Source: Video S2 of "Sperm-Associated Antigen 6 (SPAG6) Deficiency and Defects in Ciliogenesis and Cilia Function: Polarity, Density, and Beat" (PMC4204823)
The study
The authors compare wild-type mice with mice lacking Spag6, a gene for a protein of the axoneme central apparatus, and examine the cilia and epithelial cells of the trachea and brain ependyma.

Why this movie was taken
It is the wild-type sample (labelled "Wild-type" in the frame) of an airway clearance test; a separate movie shows the Spag6 knockout. Pieces of trachea from three-week-old mice were placed luminal side down on a coverslip with some drops of blood in 37°C PBS, so that blood cells serve as visible particles. Single panel, differential interference contrast, inverted microscope, 100x oil objective, colour camera; there is no fluorescent marker and colour reports nothing specific. The open white arrows were added by the authors to annotate flow; they are not structures. Recorded at 30 frames per second and described as real time; 383 frames, no printed clock. No scale bar is visible and no scale is given.

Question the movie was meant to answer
Do blood cells move over the tracheal epithelium, and if so, how?

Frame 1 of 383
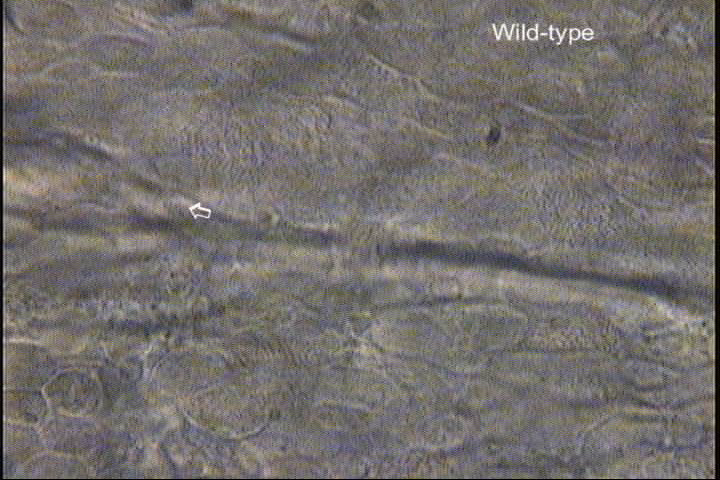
The tissue is a live piece of wild-type mouse trachea, whose lumen is lined by multiciliated cells interspersed with secretory cells. From other work, each multiciliated cell carries a few hundred motile cilia, in which dynein arms slide the nine outer doublets and the central apparatus, where SPAG6 sits, helps regulate that sliding through the radial spokes to shape the bend. Basal bodies aligned within and between cells point the effective strokes the same way, so many small strokes add up to one directed current that carries mucus toward the larynx.

The experiment tests that summed output. Red blood cells cannot swim, so sustained directional travel over the epithelium would report fluid driven by cilia, whereas simple diffusion would only make them jitter; drift of the bath or tissue is the alternative to exclude.

At this moment the epithelium lies against the coverslip, with rounded cell outlines on one side of a long dark band that is probably a fold or groove in the surface. Individual cilia are not resolved, and the fine striping may be video noise. The authors' arrow marks a flow direction along the band, but one frame cannot show beating or transport, and I cannot confidently identify a blood cell yet.

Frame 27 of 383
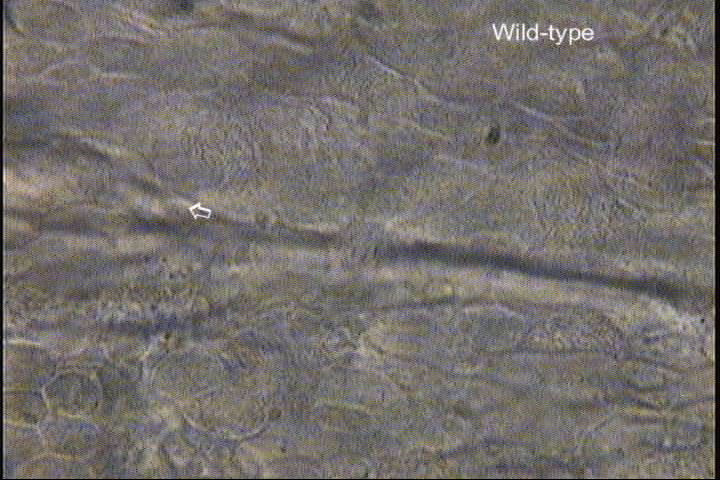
The ciliated cells are beating while the epithelium beneath them holds still over this interval of just under a second: the fold, the cell borders and the dark fixed speck keep their places to within a few hundredths of a cell width, so bulk tissue drift is not carrying the scene along.

Against that fixed background, fine texture ripples in discrete patches: over a cell near the upper edge, beside the fold, where the dark fold is interrupted, and over a large rounded cell below it. Each patch repeats between about five and eight times a second, whereas the neighbouring rounded cells and the plain cell surfaces show no rhythm. Video noise would not keep to certain cells or repeat, so these are most likely tufts of motile cilia, although individual cilia and the direction of their effective strokes are not resolved.

Along the lower side of the fold faint curved edges and a tiny dark speck are visible, but they shift too little to separate from the slight settling of the tissue. Directional clearance is not yet shown.

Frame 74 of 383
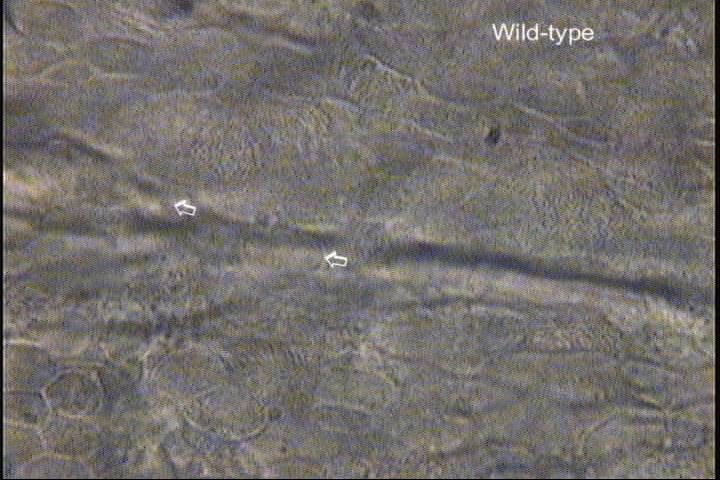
The beating epithelium is already carrying material along the fold, slowly at first. Over about 1.6 seconds a tiny dark speck near the fold's far end slides along its lower side in the direction the authors mark, by roughly a third of a cell width, and the faint curved front of a larger body midway along the lower side creeps the same way at about 1 µm per second, if a cell 6 µm wide sets the scale. Both pick up pace through the interval while the cell borders hold almost still, so one current in the groove fits better than tissue drift or jitter. The round outlines below the fold and a small rounded body on it stay in place, so those are epithelial or attached.

Ripples over particular cells fade and return about 5.5 times a second beside the fold and near the upper edge, and about seven times a second over the large rounded cell below it. Such local, steady rhythms fit ciliary tufts, with neighbouring cells running at their own rates. I cannot tell effective from recovery strokes, and bath flow could also move the particles.

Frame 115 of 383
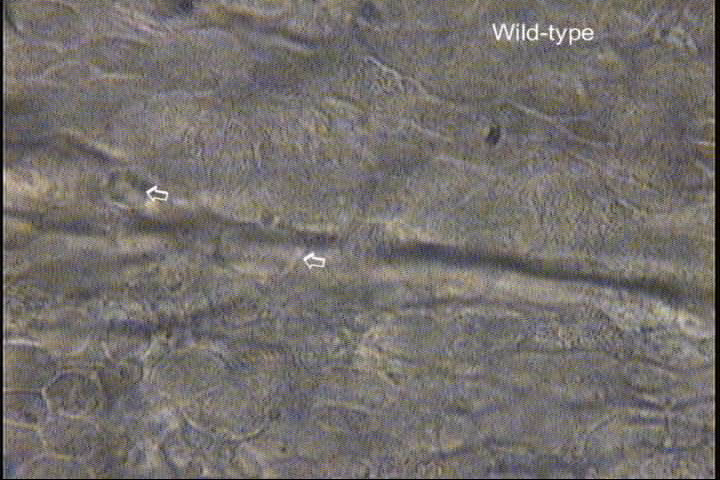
The current over the beating epithelium strengthens and now carries a recognisable particle. Beside the fold, a rounded body, probably a blood cell, comes into view as a partial outline and creeps past stationary epithelium in the direction the authors mark. Its front gains about 0.7 of its own width in 1.4 seconds, with the fastest travel at the end. The small body on the fold and the neighbouring cell borders stay put, so the tissue is not carrying it, and the steady one-way shift is hard to explain by Brownian jitter.

On the lower side of the fold, ahead of the second arrow, the curved front of the larger body keeps advancing the same way, by roughly a quarter of its width, and it too speeds up. Two bodies quickening together suggest that the shared flow is rising, rather than each one simply working free of drag.

Ripples over the nearby ciliated cells keep their rhythm of about 5.5 per second, so aligned effective strokes are the likely drive, but the rise in speed is not matched by faster beating. Bath flow could add to it and is not excluded.

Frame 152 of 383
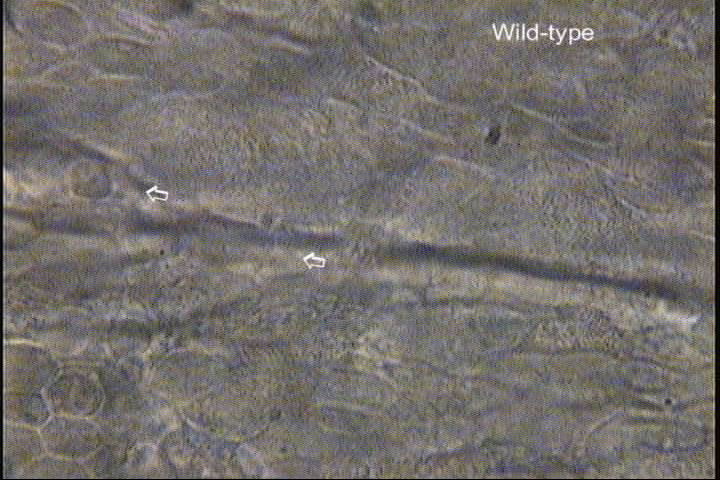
The current over the beating epithelium keeps carrying the same body, and its smooth, isolated round outline now makes a blood cell much more likely. It travels along the upper side of the fold in the marked direction, covering about 0.8 of its own diameter in 1.2 seconds. If it is a mouse red cell about 6 µm wide, it runs at roughly 7 µm per second for the first third of a second, then settles to a slow creep of about 2.5 µm per second, while the fold and epithelial borders hold still. Together with the previous interval, this is one continuous, one-way track of more than two seconds, which excludes jitter and tissue drift.

Below the fold, ahead of the second arrow, the larger body now shows most of its rounded outline and advances the same way by about a fifth of its width; it also loses pace. Ripples beside the fold keep repeating at about 5.3 to 5.5 per second, so the flow has ebbed without a matching drop in beating. These speeds are well below the roughly 39 µm per second measured for beads on open, submerged mouse trachea [PMC2654158]. Resistance in the thin gap against the coverslip could explain that difference; bath flow remains possible.

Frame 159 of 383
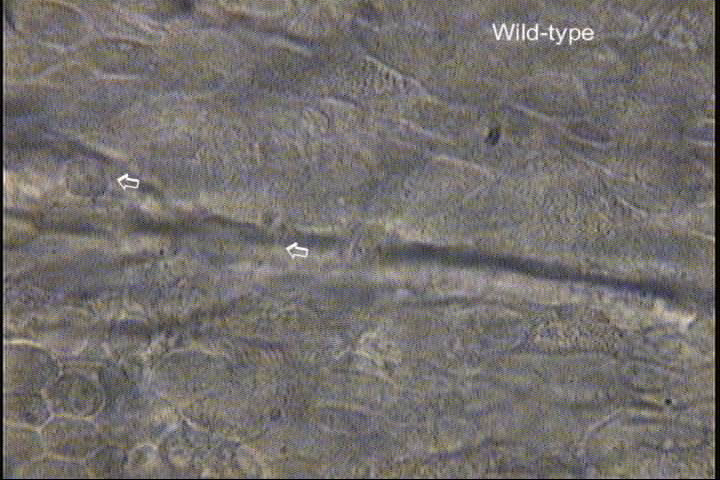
The blood cell keeps up its slow creep while the ciliated cells around it go on beating. Its round outline advances along the fold by roughly a tenth to a seventh of its width in a quarter of a second, in the same direction as before. That small step is about 3 µm per second on the 6 µm assumption, so the cell has slowed since its fast run but has not stalled.

The ripples near the upper edge, beside the fold and over the rounded cell below it change from frame to frame, as expected if their cilia are still active. The slower pace therefore need not mean that beating has failed; a weaker local current or drag against the fold or coverslip could produce it, and so short an interval cannot separate them. Both arrows jump forward at the end, but that is the authors' repositioning, not a measure of flow.

Below the fold, the larger rounded body remains visible ahead of the second arrow, but its shift over this interval is too small to measure reliably.

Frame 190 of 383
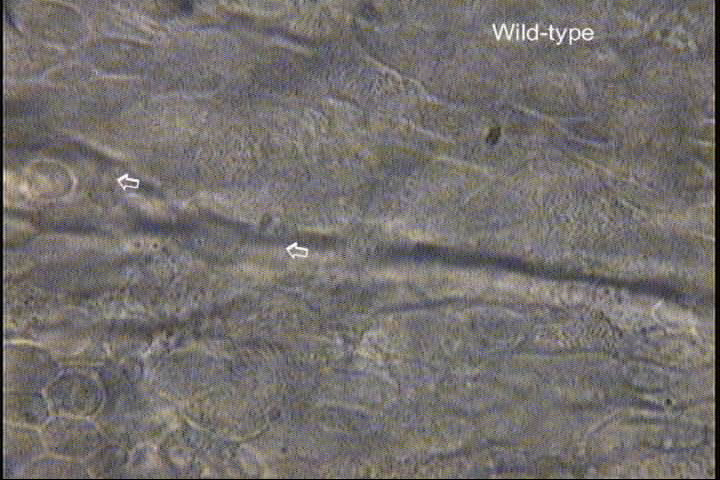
The current along the fold surges, and cargo at all three sites moves with it. The blood cell on the upper side travels about three quarters of its diameter in one second, fastest in the middle of the interval and slower near the end, while the fold, the polygonal cell borders and the dark speck stay fixed. With the same assumed 6 µm width, that averages 4 to 5 µm per second. Its rim brightens and an inner ring appears, as in a dimpled red cell, so its height or the focus has probably shifted.

Below the fold, the larger body ahead of the second arrow moves the same way by about a third of its width. At the far end of the fold, on its lower side, a bright curved edge also advances, mostly in the later part; it is probably the front of another blood cell.

Three separated bodies speeding up within the same second suggest one current serving both sides of the fold, not separate releases from drag. Ciliary patches beside the fold hold their rhythm at about 5.4 per second, so faster beating does not explain the surge. Steadier alignment of strokes, a wider gap or bath flow could.

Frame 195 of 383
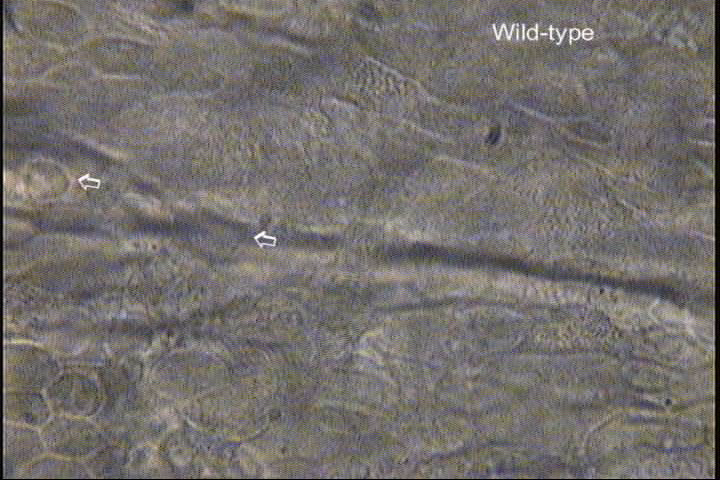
The ciliated epithelium is still beating while the blood cell above the fold edges onward in the same direction. Over about 0.17 seconds, close to one beat of the cilia beside the fold, its trailing rim shifts by less than a tenth of its width, while the neighbouring borders and dark speck stay put. That is near the measurement limit, so it supports continued travel but cannot show whether individual strokes push the cell in steps.

Near the upper edge, fine ripples sharpen within one anchored cell, and other patches change out of step with it. Local ciliary activity fits this better than a change in focus across the tissue, and tufts that beat at slightly different rates would drift in and out of step in just this way.

Just below the fold, ahead of the second arrow, lies the larger rounded body the authors are probably following, and at the fold's far end the bright curved edge is still in view. Each shifts too little here to measure with confidence, so this interval adds no independent evidence about their transport.

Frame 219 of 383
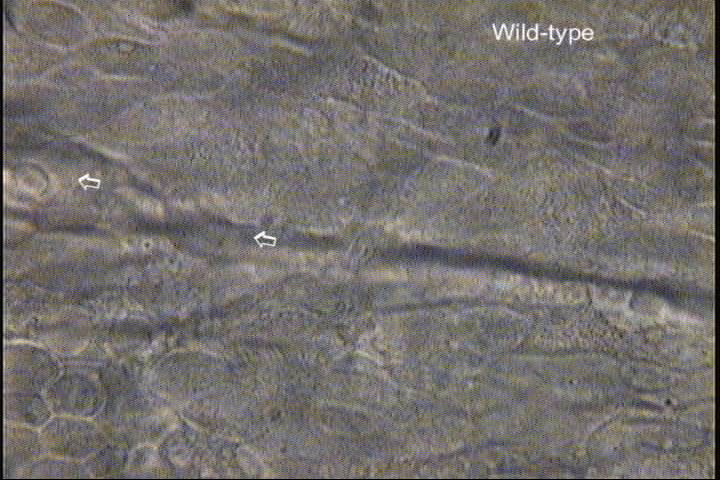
The blood cell above the fold keeps travelling along the beating epithelium without a stall. Over 0.8 seconds its trailing rim shifts by about a third of its width in the marked direction, in fairly even steps, while the cell borders and dark speck hold still. With the assumed 6 µm width, that is between 2 and 3 µm per second, slower than during its earlier run.

At the fold's far end, the bright edge advances the same way by about half a blood-cell diameter, and a rounded body is now clear behind it, which strengthens the case for another blood cell. Ahead of the second arrow, the larger rounded body also gains ground, by roughly a sixth of its width, and two tiny dark specks just in front of it drift the same way. Cargo at all three sites therefore shares one direction, though not one pace.

Where the dark fold is interrupted, a patch of parallel oblique stripes sharpens, fades and returns in place about 5.3 times a second. It is probably a tuft of cilia reaching over the groove, caught at different phases of its beat. Active cilia this close to the cargo's path make ciliary drive more plausible, but bath flow is not excluded.

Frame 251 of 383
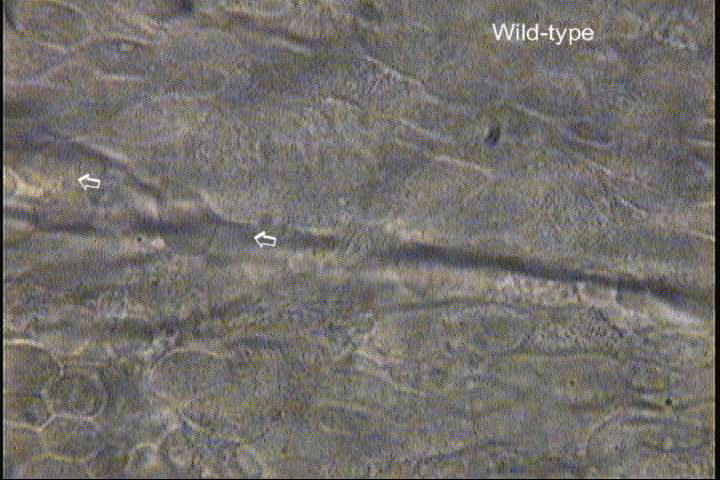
The current no longer behaves the same everywhere: the first blood cell runs out of the field while cargo behind it slows. Its trailing rim covers about three quarters of a cell width in one second and is fastest at the end, around 5 to 6 µm per second on the 6 µm assumption, even as its outline breaks into a bright patch at the edge of the field.

Beyond the second arrow, the larger rounded body advances the marked way by roughly a fifth of its width, mostly early, and then slows. A bright wedge appears at its front, and the tiny dark speck ahead moves on with it by a similar amount, so the speck is travelling material, not an attached obstacle. The body at the fold's far end creeps the same way by about a quarter to a third of a blood-cell diameter and also loses pace.

The striped tuft behind the second arrow still fades and returns at about 5.4 per second, so cargo slows without a matching drop in beating. Crowding or drag upstream, where the gap may be narrower, fits cargo slowing there while the first cell runs free. A bath current slowed by the same obstacles remains possible.

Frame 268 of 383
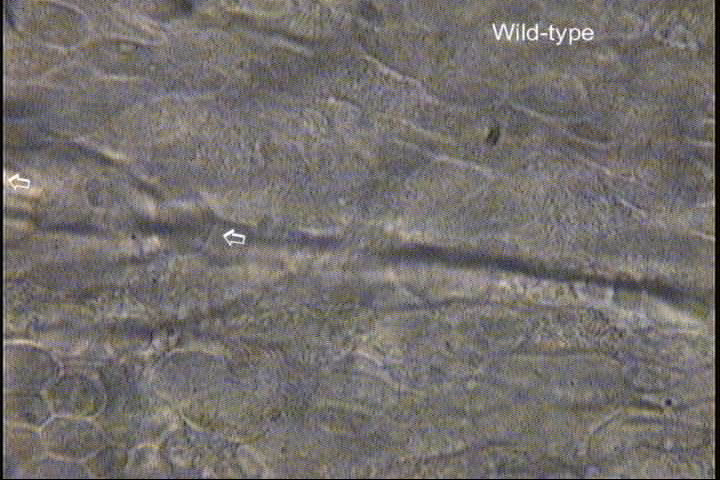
The ciliated cells are still beating, but the current beside the fold gains little ground in this half second. The larger body beyond the second arrow shifts by less than a tenth of its width in the marked direction. The striped tuft behind it sharpens and fades in place at about its usual rate, which makes resistance or a weaker current a better explanation than stopped cilia.

The tiny dark speck ahead of that body moves slightly the same way, past unmoving cell borders, so it is loose and is being carried or pushed. The body at the fold's far end also creeps onward, by a little under a tenth of a blood-cell diameter, against ciliated cells that do not shift at all. Small as these steps are, they agree in direction.

The first blood cell leaves the field during this interval, so its track ends there. The small round outline behind it was already there beneath the old arrow, so it is not new cargo.

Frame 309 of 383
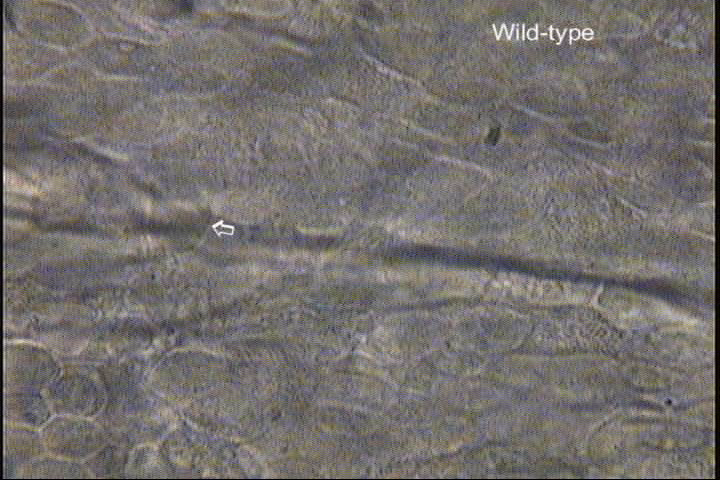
The current along the fold keeps creeping in the marked direction, but over this 1.4 seconds cargo moves by only a small fraction of a cell width. The larger body beyond the second arrow advances by a few hundredths of its width, while the tiny dark speck ahead edges the same way and leaves its bright neighbour behind. The speck is therefore loose or only weakly held, and flow, rather than pushing from behind, may be moving it.

At the fold's far end, the curved edge of the other probable blood cell advances by about a quarter of a blood-cell diameter, somewhat faster in the second half. The row of small bodies in front of it moves the same way at a similar or slightly faster pace, so these are probably small particles travelling in the groove ahead of the cell, perhaps platelets or debris. Cargo at separated sites gaining ground while the cell borders hold still again argues against tissue drift.

The striped tuft still sharpens and fades a little over five times a second, so its cilia probably keep beating as the cargo crawls; bath flow is not excluded. The small round outline near the field's edge fades in place, perhaps by leaving focus.

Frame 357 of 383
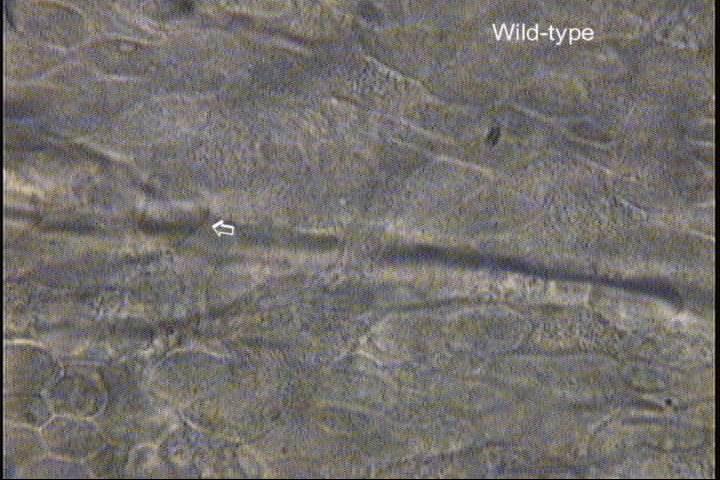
The beating epithelium keeps a weak current going along the fold, and over these 1.6 seconds cargo only inches along. The curved edge of the probable blood cell at the far end moves the marked way by about a fifth of a blood-cell diameter, mostly in the first half, and then slows. The row of small bodies ahead of it drifts the same way at a similar pace, past an anchored neighbouring cell, and some change from beads to short streaks, probably as they turn or change height. The larger body beyond the second arrow also creeps: its leading end moves on by roughly a tenth of its width while its rim gains contrast.

Cilia have not stopped. The striped tuft bridging the fold still repeats a little over five times a second, and the cell near the upper edge keeps its rhythm of about 5.6, although the patch beside the fold now runs slightly slower, near five per second. That small drop cannot account for cargo moving several times more slowly than before. Crowding or drag in the narrow gap, or a fading bath current, fits better; these frames cannot choose between them.

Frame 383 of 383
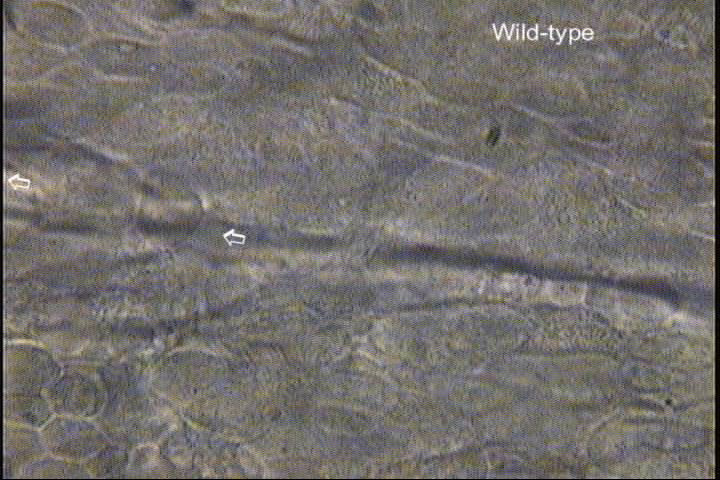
The beating epithelium ends the movie with its cargo almost parked. Over the last 0.9 seconds the larger body straddling the fold beyond the second arrow gains a smooth outline and a bright trailing cap, most likely through a small change in height or focus, and creeps by at most about a twentieth of its width. The probable blood cell at the far end and the row of small bodies ahead of it advance by only a few hundredths of a cell diameter. The striped tuft still sharpens and fades about five times a second, so cilia next to the slowed cargo probably remain active. The final arrow changes are annotation, not transport.

Across the movie, one blood cell was carried past anchored epithelium and out of the field, and a larger body, another probable blood cell and small particles were carried the same way along the fold. Their shared surges and slowing, over a nearly constant beat, support directional clearance whose pace is set by more than beat frequency. Aligned ciliary strokes are the likely drive; excluding bath flow, and showing what SPAG6 contributes, needs controls such as the knockout movie.

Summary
The tracheal lining moves fluid by summing many strokes: from other work, dynein slides the axonemal doublets, the central apparatus and radial spokes together control dynein [PMC7147805], and aligned basal bodies give the strokes a shared direction. Here the epithelium stays anchored for 12.8 s while discrete patches of fine texture ripple rhythmically, mostly 5 to 7.5 times a second, including a striped patch bridging the fold. These are most likely beating ciliary tufts.

Material creeps along the fold from the first seconds, always in the marked direction. A speck at the fold's far end and the front of a larger body on its lower side are moving by 2 s. By 3.8 s a rounded body, probably a blood cell, is travelling along the upper side; it speeds up near 4 s, slows near 5 s without stopping, surges again near 5.8 s and leaves the field just before 9 s. The larger body keeps pace below the fold until about 7 s, then slows. Another probable blood cell enters at the far end by about 5 s, pushing behind or following a row of small particles. Apart from the first cell's final run, cargo slows strongly after about 7 s and is almost parked by the end, while the beat near the fold drops only from about 5.5 to about 5 per second.

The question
Largely answered for whether: blood cells do move over the epithelium. One is followed for more than five seconds, one way along the fold and out of the field (frames 90 to 262), while cell borders and the dark speck hold still. That excludes tissue drift and makes simple diffusion unlikely. A larger rounded body (frames 27 to 383), another probable blood cell (about 150 to 383) and small particles go the same way. If the first cell is 6 µm wide, it moves at about 2 to 7 µm per second, far below the roughly 39 µm per second of beads on open mouse trachea [PMC2654158].

How they move is less certain. Ciliary flow is the likeliest drive, because rhythmic tufts border the path, but stroke direction is unresolved and bath flow is not excluded. In the companion knockout movie a blood cell beside the tissue stays in place for about seven seconds, which fits a ciliary drive, although that field has a different geometry. The authors' arrows are not independent evidence, and SPAG6's role cannot be judged from wild type alone.

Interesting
1. Cargo speed rises and falls several-fold while beat rate hardly changes, and separated bodies often surge or slow together (frames 100 to 125, 160 to 195, and after 210). Flow in the groove may depend on gap depth, crowding or bath currents more than on beat frequency. I am confident of the speed changes, less of the cause. Tracking non-adhesive beads with high-speed imaging in gaps of different depth, with and without arrested cilia, would test this.

2. Ciliary patches hold different rhythms throughout: about 5.6 per second near the upper edge, 5.4 beside the fold and 7.4 over a cell below it. Neighbouring cells therefore cannot keep a fixed phase, yet cargo moves one way, so shared stroke direction may matter more than shared timing. Confidence in the rates is good; two outlying patches, near 2.3 and 14 per second, could be sub- or overtones. Several hundred frames per second, with direction mapped per cell, would settle it.

3. A cluster of rounded, close-packed outlines below the fold stays put and shows no rhythm at all, although its members are about as wide as the moving cell. They could be non-ciliated epithelial cells or settled blood cells outside the current. Identity is uncertain; staining for acetylated tubulin, a secretory-cell marker and TER119, a red-cell marker, would decide.

